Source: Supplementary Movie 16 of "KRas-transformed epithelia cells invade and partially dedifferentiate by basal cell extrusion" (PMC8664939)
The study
The authors express the oncogene KRasV12 mosaically in the outer epidermal layer (periderm) of transparent zebrafish embryos, using the krt4 promoter, and follow the fate of these cells live. Cells expressing EGFP-CAAX serve as controls elsewhere in the paper.

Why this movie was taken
It is a zoomed-in, high-resolution view meant to follow the membrane and actin of a single KRasV12 cell within the epidermis. Green is EGFP tethered directly to KRasV12 (EGFP-dt-KRasV12), which the authors say localizes to the apical membrane. The line also carries periderm:Lifeact-mCherry, which labels actin in periderm cells; it is taken to be the magenta channel. There is one panel, without a side view. The printed clock starts at 00:00:00 but is missing from the last frame; the frame interval, embryo age and p53 status are not stated for this movie. The white scale bar has no stated length.

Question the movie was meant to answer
How do the shape of a KRasV12-expressing epidermal cell, its green-labelled membrane and the surrounding actin change over time?

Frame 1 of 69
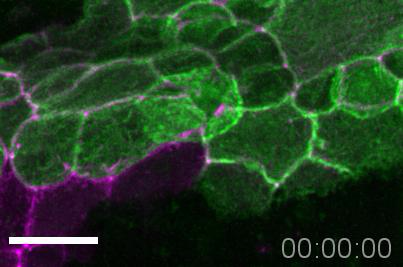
The periderm is the embryo's outermost epithelial sheet, normally made of flat polygonal cells sealed to one another by apical junctions, with cortical actin beneath the membrane setting tension and shape. KRasV12 is locked in its GTP-bound state and signals continuously from the membrane to pathways such as MAPK and PI3K, which in other epithelia can alter contractility, adhesion and whether a cell stays in the layer. The experiment asks what this does to the shape, apical membrane and actin of one cell among its neighbours.

The sheet is still continuous, but it is not a uniform mosaic: most cells here carry EGFP-KRasV12 at varying levels, while a few along the lower left edge show only Lifeact, so the central cell's neighbours are largely mutant too. Junctions carry both markers, with Lifeact concentrated where several cells meet, as expected of load-bearing vertices. Several cells look rounded or stretched, and some outlines overlap, suggesting bulging or crowding; the long territory beside the central cell is two KRasV12 cells, a nearer and a farther one, divided by a shared junction. In the centre, KRasV12-rich membrane forms a dense, irregular apical patch squeezed between neighbours, with two short, thick actin accumulations beside it; a cleft at one of them sets off a wedge-shaped lobe. These are probably sites of local contraction or membrane folding, but without a side view I cannot tell whether this cell is rising, sinking or simply folded.

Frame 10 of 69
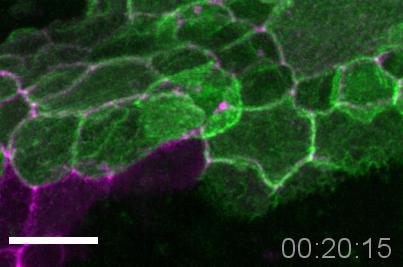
Over these 20 minutes the epithelial sheet holds together while the apical membranes above it keep remodelling. The polygonal KRasV12 cell beside the central one keeps the same neighbours and vertices, so its junctions are neither slipping nor breaking. By contrast, a small KRasV12-rich membrane fold along its far junction is gone within several minutes, and oblique folds become clearer across the nearer of the two elongated cells.

In the central cluster, the rounded KRasV12-rich lobe gains a smoother, sharper rim where it overlaps that elongated cell, which suggests membrane doming or spreading over a neighbour, though a shift in depth could look similar. The elongated actin accumulation beside it persists, then shortens into a more compact spot by 20:15. That fits local contraction, but Lifeact reports actin and not myosin activity. The central cell's area barely changes, so there is no sign yet that it is leaving the layer.

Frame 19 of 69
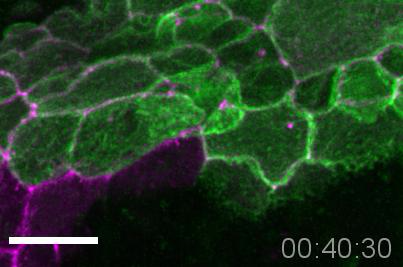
The central KRasV12 cell is being reshaped slowly while its contacts with neighbours hold. The wedge-shaped lobe and the cleft at the persistent actin accumulation have been there since the start; what changes is small, as the lobe looks more separate and a slight notch forms in the cell's outer edge next to that actin by 40:30. Actomyosin pulling the apical membrane inward could do this, though membrane folding or tilting out of the focal plane could look similar. The lobe over the nearer elongated cell sharpens around 31 to 34 minutes, then loses its clear edge and becomes mesh-like, so my earlier idea of spreading over that cell gains little support.

The polygonal neighbour assembles a new actin focus inside its apical surface, away from its vertices. It is faint at first, bright by 31:30, diffuse and irregular over the next few minutes, then compact again, so actin there is turning over, perhaps through a pulse or endocytosis. This cell's area and vertices barely change, so the focus is not visibly constricting it. No cell has left the sheet.

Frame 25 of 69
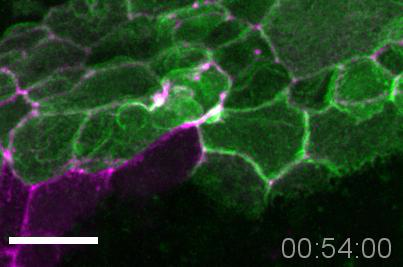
The central KRasV12 cell switches from slow folding to vigorous surface bulging, with actin gathering around its edge. Between 42:45 and 49:30, the lobe over the elongated cell rounds into a smooth, sharp-edged dome, so I was too quick to discount bulging over that neighbour. Lifeact then lines the dome's outer rim at 49:30 and collapses into a dense patch within minutes. By 54:00 a thin-walled, round protrusion rich in KRasV12 but poor in actin extends beyond that patch. This resembles blebbing: pressure pushes out weakly supported membrane, then cortex reassembles and contracts, although the frames are too far apart to follow a full cycle.

On the opposite side, the wedge-shaped lobe flattens into a narrow strip as actin strengthens along the cell's border, including next to the Lifeact-only cell. Such peripheral actin could be squeezing the cell, as in extrusion, but whose actin it is remains unresolved, and the cell is still in place. The polygonal neighbour loses its actin focus by 47:15 without constricting.

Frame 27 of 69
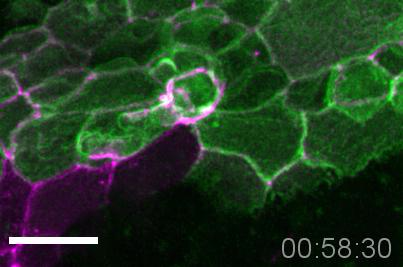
The central KRasV12 cell is now contracting around its whole edge while still blebbing. Separate actin accumulations join into a nearly continuous Lifeact ring by 58:30, and the area inside becomes smaller and rounder as its far side draws inward. Actomyosin tension is the probable cause, and the ring resembles those seen in epithelial extrusion. But it could belong to this cell's cortex, its neighbours or both, and the cell has not left the sheet.

One bleb can probably be followed through retraction: at the site of the thin-walled protrusion of 54:00, a Lifeact-rich cap lies flattened at 56:15 and an actin-lined strip by 58:30. In cultured cells a bleb expands in 10 to 30 seconds and retracts in one to two minutes (PMC4632591), so this is either a slow bleb or successive ones at one weak spot. Meanwhile a new KRasV12-rich, actin-poor dome rounds up on the opposite side, so membrane is yielding at more than one site.

The nearer elongated neighbour abruptly starts to remodel too, forming KRasV12-rich lobes near its Lifeact-only neighbours after 54:00 and then a dense actin band there, perhaps a similar bulge-and-contract response. The farther elongated cell stays quiet.

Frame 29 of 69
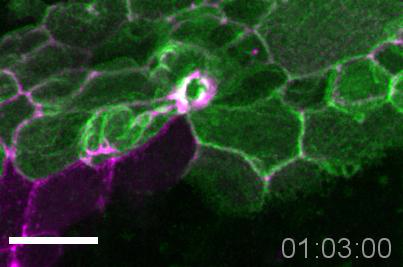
The central KRasV12 cell is rapidly losing its surface area as the actin ring closes like a purse string. In 4.5 minutes the enclosed area falls to well under half, while Lifeact goes from a thin, partly broken rim to a thick, continuous band. KRasV12-rich membrane crowds along its inner side, probably because membrane is being gathered faster than it is removed. Contraction driven by myosin is likely, though neither myosin nor the ring's owner is labelled.

The tip of the Lifeact-only cell and the polygonal neighbour's junction stay attached to the ring and are drawn slightly with it, so neighbours appear to close in without a gap. This strengthens the case for extrusion, but apical constriction alone could look the same, and the direction is unresolved. KRasV12-rich membrane also persists outside the ring, where the recent dome gives way to smaller curved lobes.

The elongated neighbour's membrane becomes a cluster of rounded, overlapping folds beside its actin band, suggesting continued blebbing or buckling there.

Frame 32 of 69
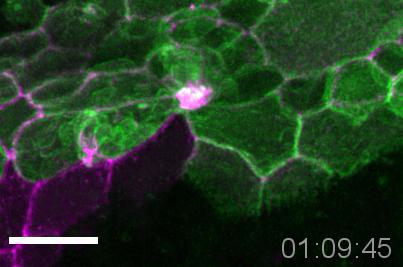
The actin ring finishes closing within about two minutes: its open centre at 01:03:00 is a solid Lifeact- and KRasV12-rich plug by 01:05:15, which then compacts only slightly. Contraction probably stalls because cortex and membrane are now packed together. The tip of the Lifeact-only cell and the neighbouring KRasV12 junctions meet at the plug, so the sheet stays sealed with no visible gap.

Just beside the plug, the curved lobes give way to a broad, rounded, hazy KRasV12-rich mass. It could be the central cell's body squeezed out above or below the ring, with the plug as its neck, or bulging membrane of an adjacent cell. Closure fits extrusion, but I see no detachment.

The elongated neighbour remains in the sheet. Its large folds break up into smaller, rounded lobes, while its actin band narrows to a compact focus at the Lifeact-only border, from which actin lines a small loop by 01:09:45. This suggests local contraction with continued blebbing or folding, not yet a ring around the cell.

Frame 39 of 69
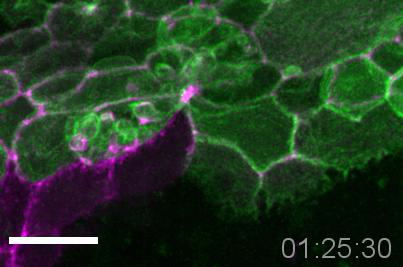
The central cell's closed ring is now being dismantled instead of squeezing further. KRasV12 signal in the plug about halves between 01:09:45 and 01:16:30, while Lifeact falls by about a third, and the plug then shrinks to a small actin focus by 01:25:30. The membrane seems to go somewhat ahead of the actin, but Lifeact is too bright to register its full loss, so the two may leave nearly together. Membrane was probably internalised, pulled away or cut off, and actin then disassembled as neighbours consolidated new contacts. They still converge there without a gap, like cells around a healing vertex.

The hazy mass beside the plug breaks into smaller rounded lobes from about 01:14, and isolated round bodies appear nearby. This could be the expelled cell body blebbing or fragmenting, or only its apical part: other work in zebrafish reports that KRasV12 cells extruding basally pinch off apical membrane (PMC9618776). An adjacent cell's bulging membrane remains possible, and I see no clear detachment.

In the nearer elongated neighbour, the single actin focus splits into several, then actin partly lines multiple small KRasV12-rich loops. Blebbing and retraction at many sites would explain this, as would engulfing membrane folds. Its outer border barely moves, so it is remodelling its surface without constricting.

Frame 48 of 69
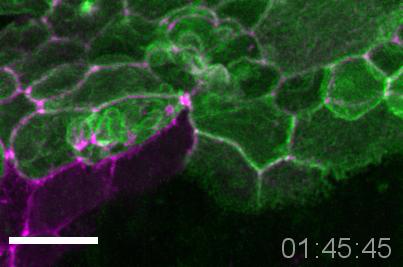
The neighbours are turning the closure site into ordinary contact while the KRasV12-rich mass beside it stays active. The actin remnant is elongated or two-part until about 01:32, then becomes a compact vertex focus. From 01:34:30 a thin, Lifeact-positive strand leads from it toward the mass. This could be a new junction lengthening as the converged cells separate, or a remaining stalk to the expelled body. The sheet shows no gap.

Smooth domes keep appearing and changing shape in the mass, two at 01:39 and a hazy one carrying both markers by 01:45:45. Their rims cross underlying junctions, so they probably lie at another depth, as a squeezed-out, blebbing body would, though the direction remains unresolved. One small round body nearby is gone by 01:39, lost, cleared or out of focus.

In the nearer elongated neighbour, bright actin-lined loops keep appearing and vanishing between frames, with no lasting rise or fall in actin over the 20 minutes, so blebbing there is sustained. By 01:43 the actin lies mostly at the end that overlaps the farther cell, which itself stays quiet. The nearer cell's outline still does not constrict, so this vigorous surface remodelling alone has not led to ring closure.

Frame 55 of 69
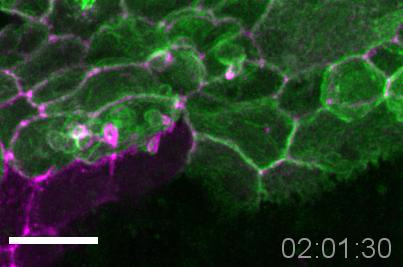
The closure site is maturing into ordinary junctions. The mass beside it thins and splits, exposing the strand from the actin vertex as a continuous border running to a new meeting point between KRasV12 cells, while the vertex focus shrinks. This favours a lengthening junction over a stalk to an expelled body.

Part of the mass condenses by 01:52:30 into a small round body rich in both markers, and at 02:01:30 it is a pale lobe capped by a dense actin spot. It could be a shrinking remnant of the central cell or a bleb retracting on the cell beneath. The other part leaves a smooth dome over an adjacent cell.

In the nearer elongated neighbour, the packed folds separate into discrete round loops. Some are KRasV12-rich and actin-poor, probably expanding blebs; others are small with thick Lifeact rims, as in retraction. From 01:57 an actin-lined loop overlaps the Lifeact-only cell, so protrusion now crosses that border, although the cell's outline still does not constrict. Rounded lobes also come to lie over the farther elongated cell between 01:52 and 02:01, either blebs spilling across the shared junction or that cell starting to bleb itself.

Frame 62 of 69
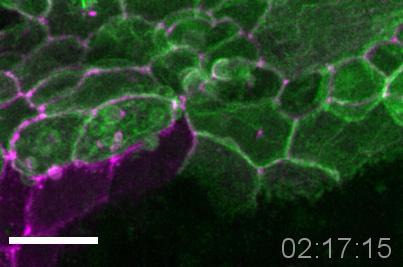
Blebbing subsides in the nearer elongated neighbour and flares in the farther one. In the nearer cell, overlapping loops thin into smaller KRasV12-rich vesicles or folds, and dense Lifeact bodies appear and vanish within a frame or two, consistent with brief actin assembly on retracting blebs. The farther cell, quiet for about two hours, forms thick actin-lined loops from 02:08:15, covering about a quarter of its surface by 02:10:30, and has largely calmed by 02:17:15. Such a delayed burst suggests that the state can start late in a neighbour, perhaps by a mechanical or chemical cue, although spread from cell to cell is a guess. Small rounded bodies persist along the Lifeact-only border.

As the folds clear, the junction between the two elongated cells shows again, running between the same bends of the outline as at the start. Blebs had only hidden it, so it need not come from a recent division.

Near the closure site, the pale lobe shrinks to a compact, actin-rich wedge by 02:10:30, then rounds up and spreads into a dome by 02:17:15. Such re-expansion argues against a steadily shrinking remnant and for live blebbing, by the expelled cell or the one beneath. The sheet stays sealed.

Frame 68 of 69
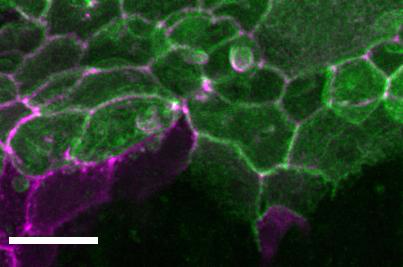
The KRasV12 cells are still blebbing, but more sparsely, and the closure site keeps its ordinary junctions. The dome beside it condenses by 02:19:30 into a small body with a thick Lifeact cap. It shrinks to a dense tip late in the interval, then rounds up again, consistent with living cortex reassembling and contracting, although its owner remains uncertain. The paler lobe persists for several minutes, then collapses to an actin focus at the vertex. With both reduced, continuous junctions show beneath, so neighbours have sealed the site.

The junction between the two elongated cells persists throughout, and both cells have calmed without losing their place. At their Lifeact-only border, a round protrusion becomes a spiky actin burst by 02:19:30, gone one frame later: probably a bleb retracting. A small KRasV12-lined sphere lingers over a Lifeact-only cell, either tethered or shed.

A Lifeact-only body appears as a faint spot at 02:21:45, reaches a KRasV12 junction two frames later as a rod, then spreads into a broad front with a narrow rear. The rest of the sheet's edge barely moves, so a motile cell arriving is plausible; but the junction alongside extends too, as it would if tissue tilted into the imaged depth. The movie does not settle this, nor link the body to the extruding cell.

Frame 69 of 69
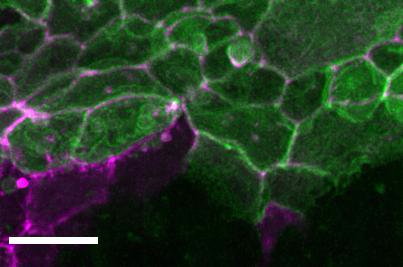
The KRasV12 cells continue patchy surface remodelling while the epithelial sheet stays sealed. Near the closure site, the rounded body that rebounded earlier is smaller and keeps a Lifeact cap on one side, as expected if cortex is pulling in a bleb. Nearby actin at the KRasV12 junctions narrows to a compact vertex focus, so the contacts continue to settle without a gap.

The junction between the two elongated cells holds. In the nearer one, an actin-lined loop near the Lifeact-only tip gives way to hazier KRasV12-rich folds; along the far corner of the other, actin thickens, probably local cortical contraction, but neither cell narrows.

A dense Lifeact-rich, KRasV12-poor body appears beside the fading KRasV12-lined sphere. It could be a retracting protrusion, a shed fragment or an object entering focus; with no later frame, I cannot tell. The larger Lifeact-only body at the sheet's edge is narrower than one frame before. The movie shows ring closure and resealing, consistent with extrusion, but never a clear detachment or its direction.

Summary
The periderm stays sealed because cortical actin and apical junctions share tension between cells; KRasV12 signals continuously from the membrane. For about 40 minutes the central KRasV12 cell, already folded and clefted, changes little while its junctions hold. From 42 to 54 minutes it bulges and blebs, and Lifeact gathers at its edge. A nearly continuous actin ring forms by 58:30, encloses only about a fifth of that area by 01:03:00 and closes to a solid plug by 01:05:15, probably through myosin contraction, while neighbours converge without a gap. The plug then loses KRasV12-rich membrane and actin, leaving a small actin focus by 01:25:30; ordinary junctions mature there. A blebbing mass beside the plug breaks up, leaving a small actin-capped body at the end (about 02:33, inferred from the interval).

The two elongated KRasV12 neighbours, separated by a junction from the start, bleb at different times: the nearer from about 54 minutes to 02:10, the farther mainly from about 02:01 to 02:15. Both stay in the sheet.

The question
The movie answers this partly. It shows clearly that the KRasV12 cell goes from a folded, irregular patch to a blebbing surface (frame 25), then loses its area in the sheet within a closing actin ring (frames 27 to 32). KRasV12-rich membrane forms thin, actin-poor domes, crowds inside the ring, then fades from the plug as the plug's actin shrinks (frames 32 to 39). Junctions settle afterwards (frames 55 to 69). This fits extrusion. Other work in zebrafish reports basal extrusion of KRasV12 cells with apical membrane pinched off (PMC9618776); the KRasV12-rich mass beside the plug could be such a fragment, but without a side view the movie does not show this. Nor does it show whether the cell leaves apically or basally, whether it detaches, which cell owns the ring, or whether it survives. Without control cells here, KRasV12 cannot be shown to be the cause.

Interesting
First, the nearer KRasV12 neighbour blebs for over an hour and the farther one only for a short spell, yet neither constricts, so blebbing alone does not commit a cell to closure. The nearer cell starts as the central ring forms, the farther one about an hour later. The timing is fairly certain, a cue passed between cells is a guess. Ablating one cell while imaging calcium, ERK and myosin reporters would test it.

Second, KRasV12-rich membrane in the plug falls by about half in seven minutes while Lifeact falls by about a third. Membrane may be endocytosed, pulled away with the cell body or pinched off as an apical fragment. Lifeact is too bright there to register fully, so the order is only suggestive and the route unknown. In embryos expressing vSrc, a closing ring splits periderm-like cells into apical and basal parts (PMC6224566). Unsaturated fast z-stacks with nuclear and endosome markers could separate these routes.

Third, the closing cell lies mainly among KRasV12 neighbours, touching a Lifeact-only cell on one side. Closure may not need a complete ring of normal neighbours. I am moderately confident, since Lifeact-only genotype is inferred. Mosaics with different neighbour compositions and separately coloured Lifeact would test this and identify the ring's owner.

